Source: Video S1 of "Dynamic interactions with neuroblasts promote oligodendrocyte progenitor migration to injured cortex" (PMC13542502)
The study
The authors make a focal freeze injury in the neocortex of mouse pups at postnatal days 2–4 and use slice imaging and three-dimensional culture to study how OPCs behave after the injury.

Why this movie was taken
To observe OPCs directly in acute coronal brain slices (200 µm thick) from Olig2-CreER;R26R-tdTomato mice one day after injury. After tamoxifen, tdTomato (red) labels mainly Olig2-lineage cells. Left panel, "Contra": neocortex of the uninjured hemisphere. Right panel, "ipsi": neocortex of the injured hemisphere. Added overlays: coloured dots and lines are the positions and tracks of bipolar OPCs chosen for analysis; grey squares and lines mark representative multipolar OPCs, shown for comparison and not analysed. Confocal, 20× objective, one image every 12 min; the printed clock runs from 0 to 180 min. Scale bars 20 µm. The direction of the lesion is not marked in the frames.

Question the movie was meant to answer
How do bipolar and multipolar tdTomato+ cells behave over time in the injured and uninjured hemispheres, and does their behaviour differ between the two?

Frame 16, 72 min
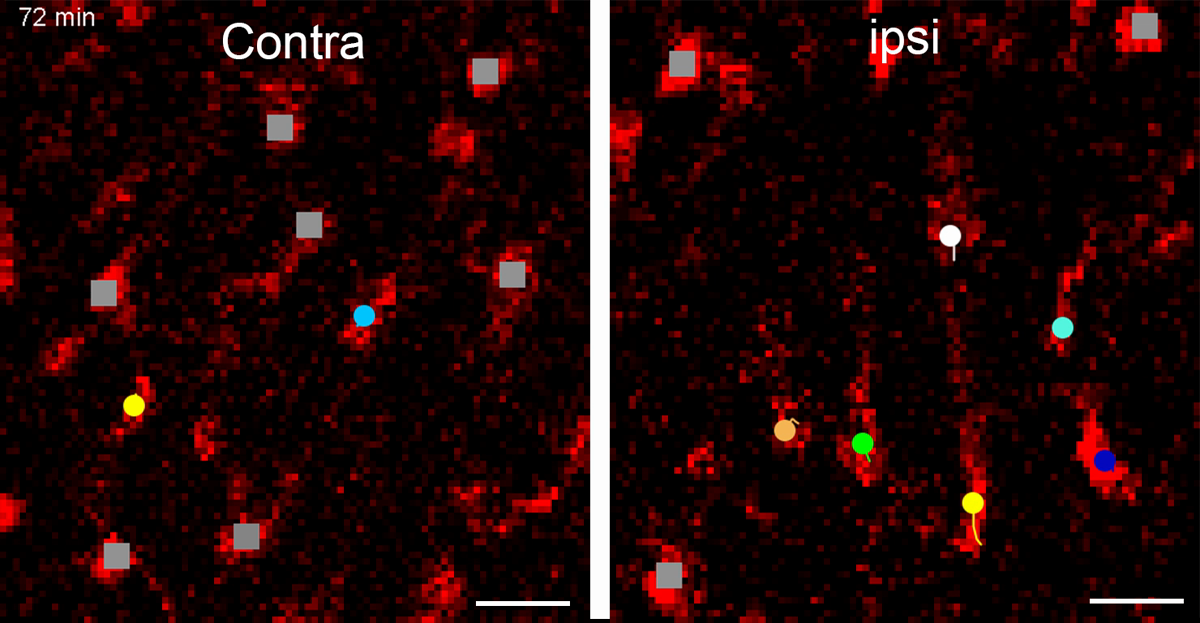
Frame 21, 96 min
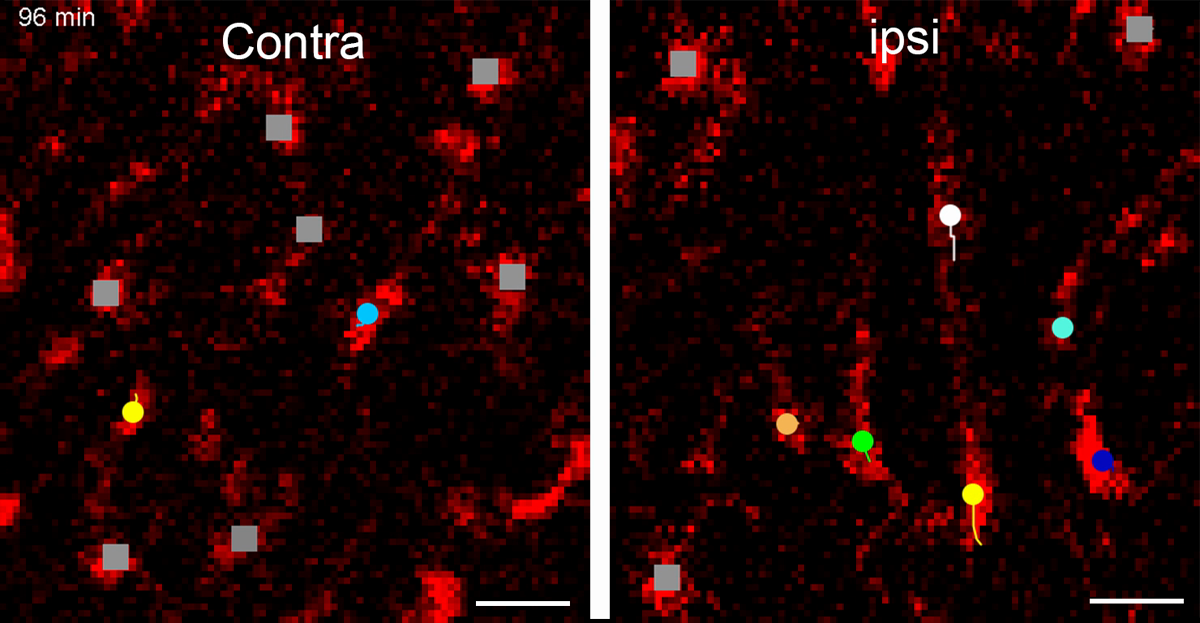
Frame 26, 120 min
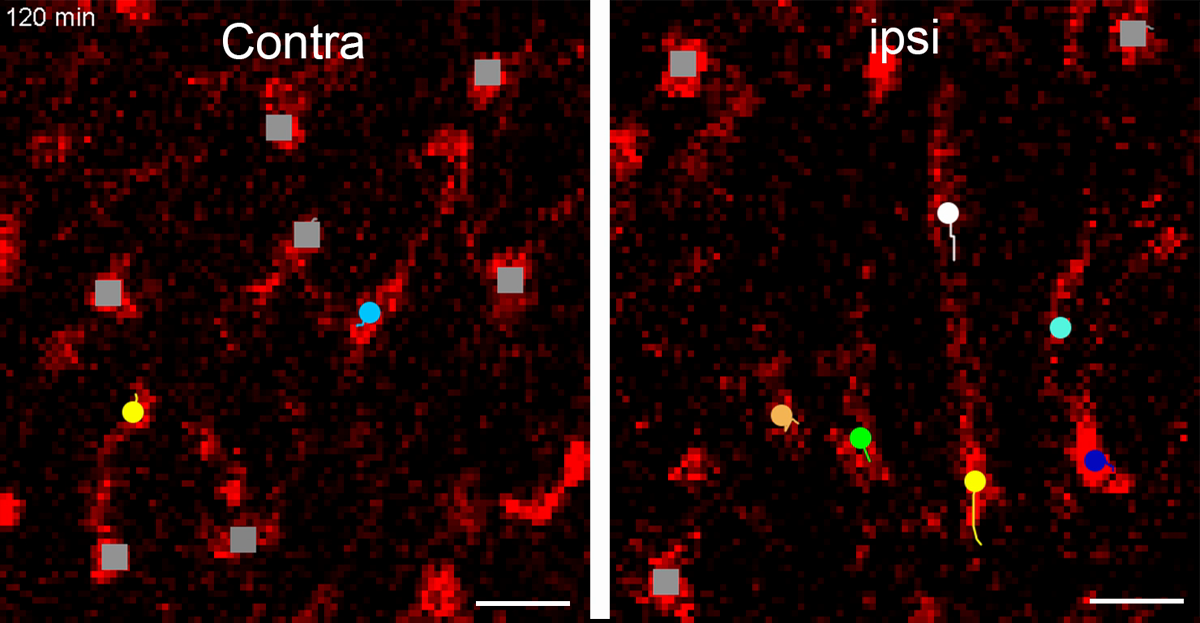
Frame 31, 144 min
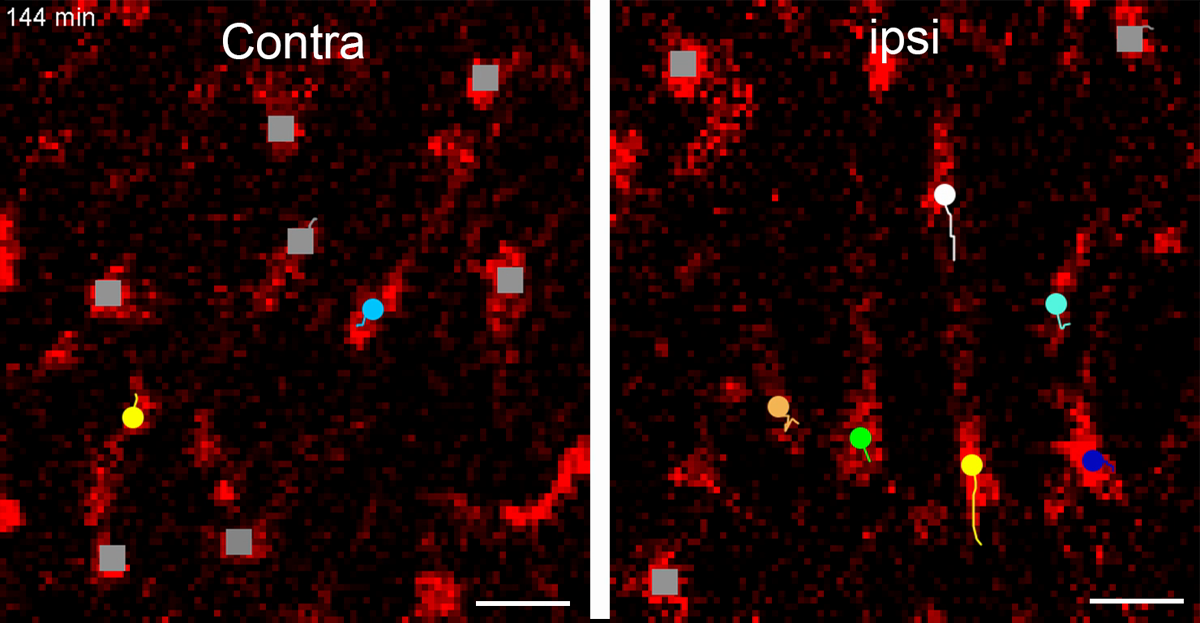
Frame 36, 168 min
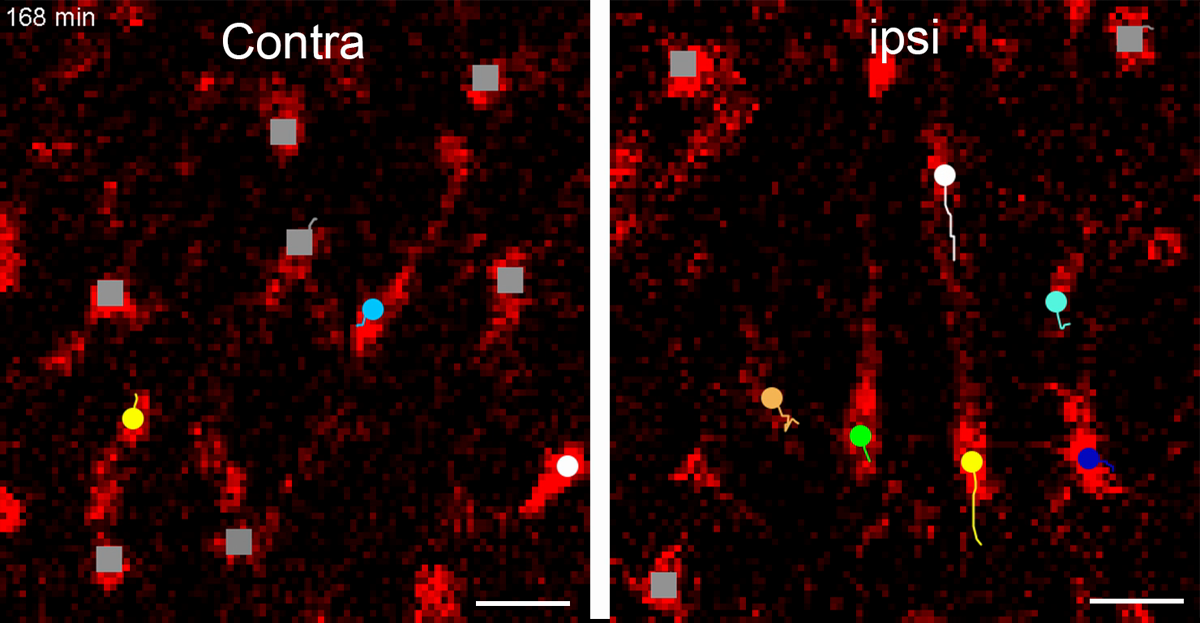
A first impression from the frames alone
Front cell speeds up as the rear cell closes in, then the rear cell stalls and the gap reopens. Seen: the tracked gap is about 61 µm at the start, narrows to about 57 µm at 72 min and again at about 120 min, and is about 62 µm at 180 min. After each minimum the front cell steps forward: about 2.5 µm by 84 min, then about 2 µm in every interval from 120 to 180 min, roughly double its earlier mean speed. The rear cell nearly stops after 144 min. A faint, almost continuous strand lies between the cells late on. Known from other work: OPC processes can repel one another on contact and so keep cells spaced. Inference: a follower's process touching the front cell's rear could push the front cell on and stop the follower, so that injury-driven streaming and self-spacing act together. One pair and changes of a few µm could be chance.

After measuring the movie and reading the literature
Two trailing cells: spacing wobble, no proven push
In one pair of precursor cells moving in line through an injured newborn mouse brain slice, the distance between them shrank by about 3 µm and recovered as the front cell sped up and the rear cell slowed, but one pair with no visible contact event cannot show that either cell pushed the other.

What cannot be tested comes first: this is one pair of cells, with no membrane label, no neuroblast label and no perturbation, so cause is out of reach.

One day after a cortical freeze injury, two bipolar oligodendrocyte progenitors travel up the slice almost in line, about 60 µm apart. The first reader saw the gap shrink and reopen twice and suggested that the follower's touch pushes the leader on.

The marker numbers are as reported, but the markers were placed by hand and only 16 images underlie the 40 frames. I re-tracked both cells from the red signal with the markers masked. One of the two episodes survives. Late in the movie the gap goes from about 60.7 to 57.6 and back to 60.6 µm, while the front cell goes from 5.3 to 8.2 µm/h and the rear from 7.2 to 3.7. Rear slowing is less certain by centroid, and an edge measure shows little front acceleration. Constant speed plus tracking noise does not explain the late change, and the moving markers do not create it. The 72 min episode fails in three image-based measures. The faint strand is there at all 16 time points, so it marks no moment of contact.

Does one cell drive the other? Independent shuffles of the two cells' steps give a dip and recovery this large in 8–17% of trials, and match the gap-to-next-step correlation in 28–29%. Against my reading, the opposite speed changes taken together are less common by chance on the markers (p 0.021), though not on image tracks (p 0.12). In 4 of 4 steps after the smallest marker gaps the front cell was fast, but the rear cell was slow in only 2 of 4. Tests chosen after seeing one pair carry little weight.

The source paper documents stop-and-go movement of these progenitors in culture, and speed-up on neuroblast contact; either could explain the leader's spurt. It reports no contact among 51 migrating progenitors in culture. Known repulsion between progenitors is retraction and turning, which is not seen here. The other four movies hold no comparable pair. Figure 1G could not be opened.

My judgement: a real fluctuation of about 3 µm in one pair, most likely independent stop-and-go migration (about 70%). Follower-driven propulsion is not supported, and not excluded.

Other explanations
1. Follower's contact speeds the front cell (the reader's idea), about 8%. For: order of events and the joint marker test. Against: no touch event visible, axis signal present from 0 min; 72 min episode fails; known OPC repulsion is process retraction and change of direction, while here both cells keep going dorsally; the authors saw 0 of 51 OPC–OPC contacts in explants, which is not this slice.
2. Unlabelled neuroblast contact or scaffold change speeds the front cell, about 15%. For: the source paper reports OPC speed-up during neuroblast contact (11 cells) and over half of bipolar OPCs on radial glial fibres. Not testable: neither is labelled here.
3. Late slice-wide change, about 5%. For: 2 of 4 other ipsilateral bipolar markers move much more after 120 min (cyan -0.5 to 6.1, orange 0.8 to 6.3 µm/h). Against: green rises only 2.4 to 3.4 and navy does not; image tracking gives cyan only 2.1±0.7 and orange 4.0±4.5; the rear cell slows.
4. Marker error: likely cause of the 72 min dip; about 2% for the late one.

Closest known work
Nearest opened: PMC13542502 (source): same movie; saltatory OPC migration in culture and speed-up by neuroblast contact. Differs: no OPC–OPC pair analysis, and no OPC–OPC contact seen. What is left as new is only one unexplained pair.
PMC8766310 (opened in passages, review): OPC contact-mediated repulsion in development, after injury and in adults, citing Kirby 2006 and Hughes 2013; there processes retract and direction changes, not a leader pushed forward.
PMC8128074 (opened in passages): adult NG2-glia overcome self-repulsion spacing after cortical injury; adult, over days.
PMC11052573 (abstract only): Schwann cells, contact inhibition of locomotion can propel a group; closest mechanism, different cell.
PMC4181976 (abstract only): OPC processes retract on contact with motor exit point glia.
PMC3807738 (Hughes 2013): not in the open collection.

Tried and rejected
First drift script failed on a library argument; replaced by normalised cross-correlation. Single-peak soma tracking too jumpy. Gap/next-step correlation in all ipsilateral pairs rejected as a control: it ranges from -0.82 to +0.51 through shared trends, and non-aligned pairs give more negative values than this pair. Template tracking of the orange and green cells unreliable. Late strand formation rejected. My own first label, that nothing here is real, was dropped after the constant-speed noise test.

